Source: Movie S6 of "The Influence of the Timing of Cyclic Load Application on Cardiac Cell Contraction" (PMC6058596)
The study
The authors culture micropatterned neonatal rat cardiomyocytes on a soft polyacrylamide gel bonded to an elastic PDMS chamber, pace them electrically, stretch the chamber cyclically at a chosen delay from each pulse, and monitor beating.

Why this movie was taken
It is a single-cell recording after 20 min of continuous cyclic stretch, with stretch starting 130 ms after each electrical stimulus (0.91 of the contraction-phase duration). Pacing and stretch are both 1 Hz, at 25°C; stretch is 4%, trapezoid, 160 ms wide. White dots are 0.2 µm fluorescent beads in the gel; their displacement reports substrate deformation. The cell itself is not labelled. Spinning disc confocal, 40x, single panel. At this magnification focus is lost during each stretch and regained afterwards; the first stretch is stated at t=0.5 s. The printed clock runs 0.00 to 15.18 s, about 30 ms per frame, with many frames apparently duplicated. Scale bar length and stretch direction are not given in the text available.

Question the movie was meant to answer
When does the cell contract relative to the electrical stimulus and the stretch, and is this timing the same from beat to beat?

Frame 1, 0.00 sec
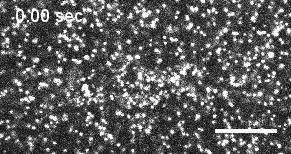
A single neonatal rat cardiomyocyte, patterned on soft polyacrylamide, is being driven by two inputs: an electrical pulse and a stretch of its substrate. In such cells, a pulse depolarises the membrane and opens L-type calcium channels, and the calcium that enters triggers further release from the sarcoplasmic reticulum. Calcium binding to troponin lets myosin shorten the sarcomeres, and adhesions pass the force to the gel. Calcium reuptake and extrusion then relax the cell and the elastic gel recoils.

The stated 130 ms delay at 0.91 implies a contraction phase of about 143 ms, so each stretch should load the cell near peak shortening and continue into relaxation. The experiment asks whether the cell still follows the pulse, or whether stretch, perhaps through mechanosensitive channels, shifts or triggers its beat.

The gel is now between stretches, its beads sharply in focus before the first stretch at 0.5 s; the preceding pulse should fall near 0.37 s. The cell is probably in diastole, but one frame without a relaxed reference cannot show whether it is pulling. The unlabelled cell may lie over the crowded central band of beads, though only coordinated inward bead movement could confirm that.

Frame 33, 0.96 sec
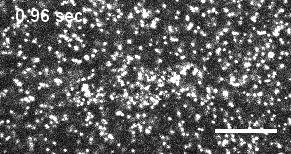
The cell contracts once before the stretch, but too early to be the beat driven by the inferred 0.37 s pulse. From about 0.10 s the beads under both ends of the central band move inward along its long axis. They peak at 0.24–0.27 s, when the gel between the two ends is about 1.9% shorter, and are back by about 0.45 s. This paired pull confirms that the cell lies along the band. The 0.15 s rise fits the stated contraction phase of about 143 ms.

The pulse should fall during relaxation, 0.27 s after this contraction began, and no second pull appears by 0.48 s. The cell was probably still refractory, though nothing here reports its membrane voltage. The contraction could be spontaneous or a late response to an earlier stretch.

The gel is lost at 0.51 s, so the stretch reaches a relaxed cell instead of one near peak shortening. Beads stay out of focus for about 0.36 s, longer than the nominal 160 ms. By 0.96 s their spacing along the cell is back at rest, while the gel is still slightly displaced sideways and recoiling.

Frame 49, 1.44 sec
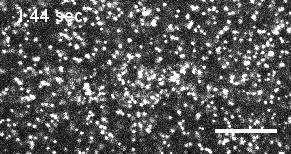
The cell beats twice in quick succession before the next stretch. It begins to pull at about 0.99 s, peaks at 1.11–1.14 s with about 1.6% shortening, and is relaxed by about 1.32 s. Beads at both ends of the band move inward and return together, so this is a true twitch and not chamber settling, which carries the whole field one way.

That beat starts about 0.37 s before the inferred pulse near 1.36 s and 0.48 s after the first stretch began. It is therefore not a response to the pulse. Spontaneous firing is possible, as is a delayed effect of the stretch, for example through calcium release or mechanosensitive channels.

A second pull begins near 1.38–1.40 s, within about 0.05 s of the inferred pulse, and is more than half developed by 1.44 s. The pulse has probably captured the cell this time because 0.37 s was long enough for recovery, whereas 0.27 s in the first cycle was not. The gel is still sharp, so the coming stretch should catch this beat during its rise.

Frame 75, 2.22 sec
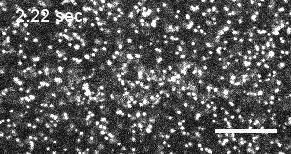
The cell is still shortening when the second stretch arrives, then rests with steady tension. At 1.47 s the beads at its two ends have covered about three quarters of the usual inward movement, and the gel is lost at 1.50 s. This is close to the intended arrangement, with load applied late in the contraction phase of a beat in step with the pulse. Its peak and relaxation are hidden.

The beads return by 1.86 s, and by 1.95 s their spacing along the cell is at its resting value. It stays there through 2.22 s, with no inward pull from either end, so no early beat follows this stretch in the visible part of the pause.

The central band blurs and thins between 2.10 and 2.22 s without any change in that spacing. This reflects the height of the gel under the cell and not a contraction. Over the same period the whole field drifts back sideways, as a viscoelastic gel would after release.

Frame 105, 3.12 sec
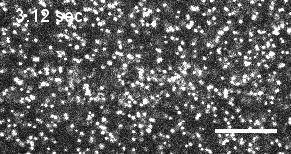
The cell rests until the next pulse and then contracts in step with it. Bead spacing along the cell is unchanged until about 2.34 s. From about 2.36 s both ends pull inward, reaching nearly a full twitch, about 1.6% shortening, by 2.46 s. This onset is within about 0.03 s of the inferred pulse near 2.35 s and about 0.98 s after the previous in-step onset, so the cell has probably followed two pulses in a row.

The gel is lost at 2.49 s, so the third stretch lands close to peak shortening, as intended. It hides the peak and the relaxation.

As the gel returns, beads in the band sharpen before those beside it, probably because the gel under the cell sits at a different height. From about 2.91 to 3.12 s bead spacing is at rest, although the band thins again at 3.12 s. Thinning of the band is therefore not a sign of contraction, and no early beat is visible after this stretch so far.

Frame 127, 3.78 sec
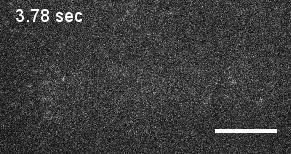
The cell stays relaxed through the pause and then contracts in step with the pulse. Bead spacing along the cell does not change from 3.12 to 3.33 s, so the visible part of this pause contains no early beat. From about 3.35 s both ends draw inward, reaching roughly two thirds of a usual twitch by 3.42 s. The onset falls at the inferred pulse near 3.34 s and about 0.98 s after the last onset. Three successive pulses have now been followed by a contraction at nearly the same delay.

Beads dim and streak at 3.45 s and the gel is lost at 3.48 s, so the stretch again loads the cell while it is shortening. Peak contraction and relaxation are hidden.

Only faint patches have returned by 3.78 s, 0.30 s after the loss of focus, so the end of this beat cannot be seen.

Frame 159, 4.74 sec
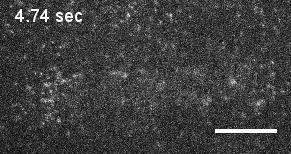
The cell now beats ahead of the pulse. Its ends are at resting spacing until about 4.11 s, start to pull inward near 4.13 s, peak at 4.26–4.29 s with about 1.5% shortening, and are mostly back by 4.41 s. This onset is about 0.78 s after the previous beat and 0.65 s after the fourth stretch began. Spontaneous firing could explain it, as could a delayed effect of that stretch.

The inferred pulse near 4.33 s falls about 0.20 s into this early twitch. The cell keeps relaxing and shows no second pull by 4.41 s, as expected if it was still refractory, although excitation itself is not recorded.

The fifth stretch removes the gel by 4.47 s, when the cell is almost relaxed. The load therefore reaches it in a different mechanical state from the previous three cycles, even though stretch timing has hardly changed. Patches of beads return unevenly by 4.74 s.

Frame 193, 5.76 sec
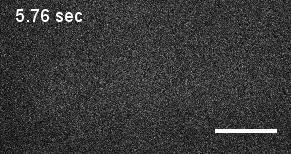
The cell returns to step with the pulse. After the fifth stretch its ends stay near resting spacing from about 4.89 to 5.31 s, apart from slow changes as the gel refocuses. There is no early beat in this visible pause. From about 5.33 s both ends pull inward, and by 5.40 s they have covered about three quarters of a usual twitch. The onset is within about 0.03 s of the inferred pulse near 5.32 s.

About 1.2 s separates this beat from the early one near 4.13 s. The early beat had left the intervening pulse unanswered, so the next visible contraction had to await the following pulse, like a premature beat followed by a pause. A beat hidden while the gel was out of focus cannot be excluded.

The central band is more crowded than usual from 5.04 s while bead spacing along the cell barely changes, so this is a change of gel height and not of traction. The gel is lost at 5.46 s during the rise, which hides the peak. Beads are still absent at 5.76 s.

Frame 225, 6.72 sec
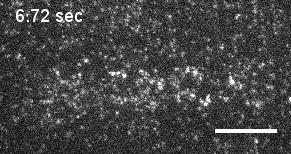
The cell again rests through the pause and contracts in step with the pulse. From 5.88 to 6.30 s bead spacing along the cell is constant, so the visible pause contains no early beat. Both ends then pull inward from about 6.31 s, at the time of the inferred pulse, and reach most of a usual twitch by 6.39 s, with about 1.3% shortening. This onset comes about 0.98 s after the last.

The central band is crowded at 5.91 s, thinner at 6.09 and 6.24 s, and denser by 6.39 s. The thinning occurs with the ends at rest, so it comes from gel height; only the late change overlaps the contraction.

The seventh stretch removes the gel by 6.45 s, so the load arrives near the end of shortening and hides the peak and relaxation. At 6.72 s beads in the band return before those beside it, which supports a height difference in the gel beneath the cell.

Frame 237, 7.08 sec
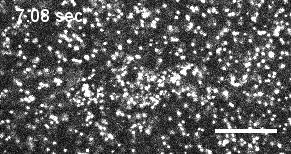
The cell is relaxed while the gel recoils beneath it from the seventh stretch, and no beat begins in this interval. Beads return across the field by 6.78 s. From then to 7.08 s the ends of the cell stay close to their resting spacing, without the paired inward movement seen in its twitches.

The central band is densest between about 6.84 and 6.96 s and then thins by 7.02–7.08 s as many beads outside it stay sharp. Because the ends do not converge, this is best explained by gel height. The band seems to sit at a different level, probably where the cell dimples the gel, so a settling gel brings the band and its flanks into focus at different times. A brief softening near 6.87–6.90 s suggests the settling is not smooth.

The whole field also drifts steadily sideways as it recovers, which fits viscoelastic recoil of the gel and chamber more than force from the cell.

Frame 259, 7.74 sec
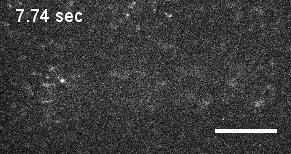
The cell contracts slightly ahead of the pulse and is at or near peak shortening when the eighth stretch arrives. Its ends rest until about 7.20 s, start inward near 7.21 s and reach a full twitch, about 1.6% shortening, by 7.35–7.38 s. The onset comes about 0.90 s after the last one and roughly 0.09 s before the inferred pulse near 7.30 s, so the pulse probably did not start this beat.

Pulse time is inferred from the stretch and uncertain by a few hundredths of a second, but the in-step beats so far began at the pulse or just after it. This one is clearly earlier relative to the stretch. The pulse would have fallen during its rise, when the cell should be refractory.

Beads streak at 7.41 s as the chamber starts to move, and the gel is lost at 7.44 s. The loss keeps the 0.99 s spacing of the earlier stretches, so the cell has shifted and not the load. Relaxation is hidden, and only faint patches have returned by 7.74 s.

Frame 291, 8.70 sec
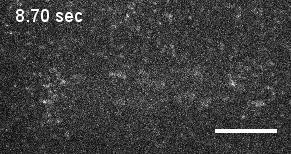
The cell beats twice between these stretches. The first twitch starts near 7.95 s, peaks at 8.07–8.10 s with about 1.5% shortening, and is over by about 8.28 s. Beads at both ends move inward and return. It begins 0.34 s before the inferred pulse near 8.29 s and about 0.5 s after the eighth stretch began, so it was not started by the pulse.

A second pull then begins near 8.29 s, in step with the pulse, and by 8.37 s has reached about half of a usual twitch. This repeats the double beat around 1.1–1.4 s, when the interval was 0.37 s. The cell had again had time to relax and probably to recover excitability. By contrast, no second pull was seen after the shorter intervals of 0.27 s and 0.20 s, as a refractory period would predict.

The gel is lost at 8.43 s, so the stretch catches the second twitch partway through its rise. Only faint patches have returned by 8.70 s, and the peak and relaxation of the second beat are hidden.

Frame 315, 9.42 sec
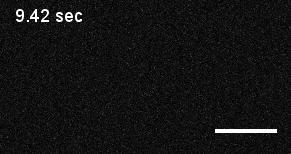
The cell makes one early beat and does not visibly answer the pulse. It is relaxed from about 8.85 to 9.03 s, pulls from about 9.04 s, peaks at 9.18–9.21 s with about 1.7% shortening, and is back at rest by 9.36 s. The paired inward and outward movement at its two ends is clear even though the band looks little changed.

This beat starts about 0.75 s after the last in-step onset and 0.61 s after the ninth stretch began, again ahead of the pulse. The inferred pulse near 9.28 s arrives 0.24 s into the twitch, during relaxation, and no new pull has begun by 9.36 s. In step, it should have been visible by then. The cell was probably refractory.

The gel is lost at 9.42 s, keeping the spacing of about 0.99 s, so the stretch timing is steady while the cell's is not. This stretch falls on a relaxed cell instead of one near peak shortening.

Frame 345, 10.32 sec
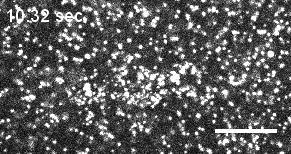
The cell rests until shortly before the pulse and then contracts. Beads return by 9.75 s, and from then to 10.14 s their spacing along the cell shows no inward pull. From about 10.17 s both ends move inward, and they peak at 10.29–10.32 s with about 1.5% shortening. The 10.32 s frame therefore catches the cell at or just past peak contraction.

The onset leads the inferred pulse near 10.24 s by about 0.07 s. It resembles the 7.2 s beat, which also began just ahead of its pulse. This beat follows the last by about 1.13 s and the tenth stretch by 0.75 s. The pulse probably fell too soon after excitation to have a separate effect.

The central band becomes very dense at 9.96 s, and its crowding declines slowly. That jump comes with no convergence of the cell's ends and changes the look of the flanks too, so it is a shift of gel height. It occurs more than 0.2 s after the beads have returned, so the gel's settling is not simply one-way.

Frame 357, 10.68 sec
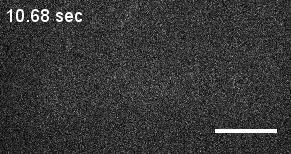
The cell is just starting to relax when the eleventh stretch reaches it. At 10.32 s its ends are still near full inward displacement, and at 10.35 s they have begun to move apart, with about four fifths of the shortening left. The gel is gone by 10.38 s, so the load arrives about 0.07 s after the peak of a beat that began slightly before the pulse inferred near 10.24 s.

The stretch is thus applied early in relaxation, whereas the in-step beats met it while still shortening. The rest of the relaxation is hidden.

The field is darkest at about 10.41–10.44 s and regains a diffuse haze by 10.56 s, so the imposed stretch probably lasts near its nominal 160 ms and the gel then settles back toward focus. Losses of focus have recurred about every 0.99 s by the printed clock, close to the stated 1 Hz. With beads unresolved at 10.68 s, the later part of this beat cannot be timed.

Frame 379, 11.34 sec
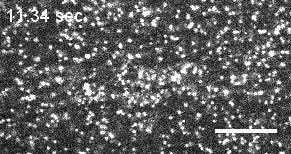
The cell again beats ahead of its pulse. After the eleventh stretch its ends are relaxed from about 10.89 to 11.07 s. They pull inward from about 11.09 s, peak at 11.22–11.25 s with about 1.5% shortening, and are roughly three quarters relaxed by 11.34 s. The rise takes about 0.14 s, matching the stated contraction phase.

The onset leads the inferred pulse near 11.23 s by about 0.14 s, so the pulse falls at peak shortening. The cell then relaxes without a second pull by 11.34 s, probably because it was refractory. This is the third successive cycle in which the contraction started before the pulse.

The beat begins 0.92 s after the previous one and 0.71 s after the stretch, compared with 0.48 s after the stretch for the beat near 1 s. Such spread argues against a trigger at one fixed delay after stretch. Refilling of the central band overlaps the twitch but starts earlier and continues through relaxation, so band density follows gel height more than force.

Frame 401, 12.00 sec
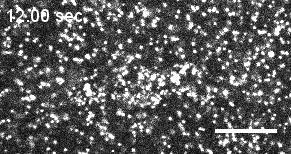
The cell is nearly relaxed when the twelfth stretch arrives, and then starts another early beat soon after the gel returns. At 11.34 s about a quarter of the previous twitch remains, and the gel is lost at 11.37 s. The load therefore falls late in relaxation.

Beads are back across the field by 11.79 s, with the cell's ends near rest until about 11.91 s. They then move inward quickly and by 12.00 s have covered about 85% of a usual twitch. This onset, near 11.92 s, is about 0.55 s after the stretch began, 0.83 s after the previous beat and 0.30 s before the next inferred pulse, so the pulse did not start it. Spontaneous firing or an after-effect of stretch remains possible.

The gel does not return smoothly: faint bead patches at 11.55 s vanish by 11.67 s before the field sharpens. This is rebound in gel height. The band's crowding at 11.88 s precedes the contraction and likewise reports height more than force.

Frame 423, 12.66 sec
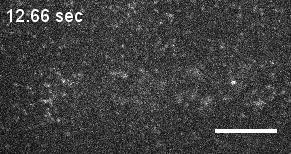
The cell completes its early twitch and then beats again in step with the pulse. Shortening peaks at 12.03–12.06 s, about 1.5%, and the ends are back at rest by 12.21–12.24 s. A second paired pull starts near 12.25 s and by 12.33 s has reached more than half of a usual twitch.

The second onset is within about 0.03 s of the inferred pulse near 12.22 s, which came 0.30 s after the first contraction began. This is the third double beat, after those near 1.1 s and 8.1 s. Intervals of 0.30, 0.34 and 0.37 s allowed a new response, whereas shorter ones of 0.27 s or less did not. The limit is thus probably near 0.3 s in this cell, with the caution that only movement is seen and not excitation.

The gel is lost at 12.36 s while the second beat is rising, so its peak and relaxation are hidden. Faint patches at 12.54 and 12.66 s show the gel refocusing unevenly after this stretch, as after the twelfth.

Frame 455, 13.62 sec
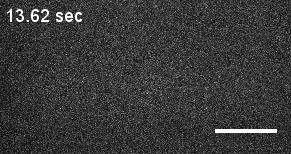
The cell makes one early beat and leaves the pulse unanswered. It is relaxed at 12.81–12.99 s, starts to pull near 13.03 s, peaks at about 13.17 s with 1.7% shortening, and is almost relaxed by 13.32 s. Both ends move inward and return, even though the central band softens and refills on a different schedule.

The onset is about 0.78 s after the last in-step beat and 0.67 s after the thirteenth stretch began. The inferred pulse near 13.21 s falls 0.18 s into this twitch, just after peak, and relaxation continues without a second pull by 13.32 s. This agrees with the earlier unanswered pulses that followed a contraction by 0.27 s or less, and supports refractoriness.

The gel is lost at 13.35 s, so the stretch meets a nearly relaxed cell. Only diffuse haze has returned by 13.62 s. The loading remains regular, and the cell's place within each loading cycle is what varies.

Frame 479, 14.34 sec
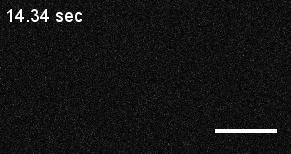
The cell produces another double beat. After the fourteenth stretch its ends are near rest by 13.80–13.86 s. They pull inward from about 13.88 s, peak at 14.01–14.04 s with about 1.5% shortening, and are relaxed by 14.19–14.22 s. A second pull starts near 14.23 s and has reached more than half of a usual twitch by 14.31 s.

The first beat starts 0.32 s before the inferred pulse near 14.20 s, so it is not driven by that pulse. The second begins within about 0.05 s after it and is probably the paced response. An interval of 0.32 s again proves long enough for the cell to respond, in line with a limit near 0.3 s.

The gel is lost at 14.34 s, with the second twitch still rising, so the load arrives during shortening even though the cell has already beaten once in this pause. The band was intensely bright at 13.74 s, before the first contraction, and thinner by 13.86 s, so that change reflects the settling gel.

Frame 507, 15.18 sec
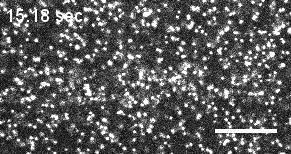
The cell ends the recording with a complete beat that comes ahead of its pulse. Beads return across the field by 14.67–14.76 s, and the ends stay near rest until about 14.85 s. They pull inward from about 14.87 s, peak at 15.00–15.03 s with about 1.7% shortening, and are nearly relaxed by 15.18 s. The next pulse would fall only at about 15.19 s, so it cannot have started this twitch.

The onset is about 0.53 s after the fifteenth stretch began and 0.64 s after the previous in-step onset. The twitch keeps the usual size and the usual rise of about 0.14 s, so what has changed is the timing of the beat and not its visible strength.

Across the movie, stretch recurs about every 0.99 s by the printed clock, whereas contractions begin at widely different points in that cycle. Eight of the fifteen inferred pulses are followed by a contraction within about 0.05 s; the other seven fall 0.07–0.27 s after a contraction has already begun. The cell is therefore irregularly coupled to its pacing.

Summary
In a paced cardiomyocyte, depolarisation triggers calcium release, myosin shortens the sarcomeres, and adhesions pull the gel inward; calcium reuptake then lets both recoil. Here stretch was timed to arrive near peak shortening.

The cell beats clearly and irregularly. In each beat the beads under both ends of the central band move inward along its axis and return, shortening the gel between them by about 1.5–1.9% in the complete twitches. Shortening takes about 0.14 s, which matches the contraction phase implied by the stated timing, and a whole twitch lasts about 0.3 s. Twenty contractions begin while the gel is in focus.

The load is regular: the gel is lost 15 times, about 0.99 s apart, and needs about 0.33 s to refocus. Afterwards the whole field drifts back sideways as the gel recoils. Changes in the crowding of the band follow gel height and are not a beat marker. Between beats the bead spacing returns to the same value, so resting traction changes little.

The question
Timing is not the same from beat to beat. Pulses are not marked; their times rest on the stated 130 ms lead before each stretch. Eight contractions begin within about 0.05 s of an inferred pulse (near 1.4, 2.4, 3.35, 5.3, 6.3, 8.3, 12.25 and 14.2 s), so the stretch catches them still shortening. Twelve others begin 0.07–0.37 s before the next inferred pulse (near 0.1, 1.0, 4.1, 7.2, 7.95, 9.0, 10.2, 11.1, 11.9, 13.0, 13.9 and 14.9 s).

Four early beats are followed by a second, in-step contraction, giving double beats; these began 0.30–0.37 s before the pulse. When the early beat began 0.27 s or less before the pulse, no separate response was seen, and the stretch met the cell anywhere from peak shortening to full relaxation. In the study's Movie S1, bead convergence before stretch instead recurs regularly every 33 frames. Whether stretch causes the early beats cannot be settled from this movie alone, and beats hidden during defocus would be missed.

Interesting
1. The split between 0.27 and 0.30 s suggests a refractory limit. Confidence is moderate, because excitation is not recorded. In neonatal rat ventricular cultures the fastest stable optical capture was 3.1 Hz, a similar interval (PMC5431527). Voltage imaging with a marked pulse and test pulses at set delays would test it.

2. The early beats could be spontaneous or promoted by stretch. Eleven of the fifteen stretches are followed by one, but the delay from stretch onset varies from about 0.48 to 0.76 s, so a trigger at one fixed delay is unlikely. In spontaneously beating murine cardiomyocyte cultures, beat rate rose transiently both on stretch and on release; blebbistatin reduced the response to stretch, while streptomycin, a blocker of stretch-activated channels, did not (PMC9541716). Confidence in either cause is low. Pacing the same cell with stretch off, then on, with calcium imaging, would separate them.

3. An early beat changes the mechanical state the stretch meets, which might in turn alter the next beat. Confidence is low. Triggering the stretch from the measured contraction instead of the pulse would test this feedback.

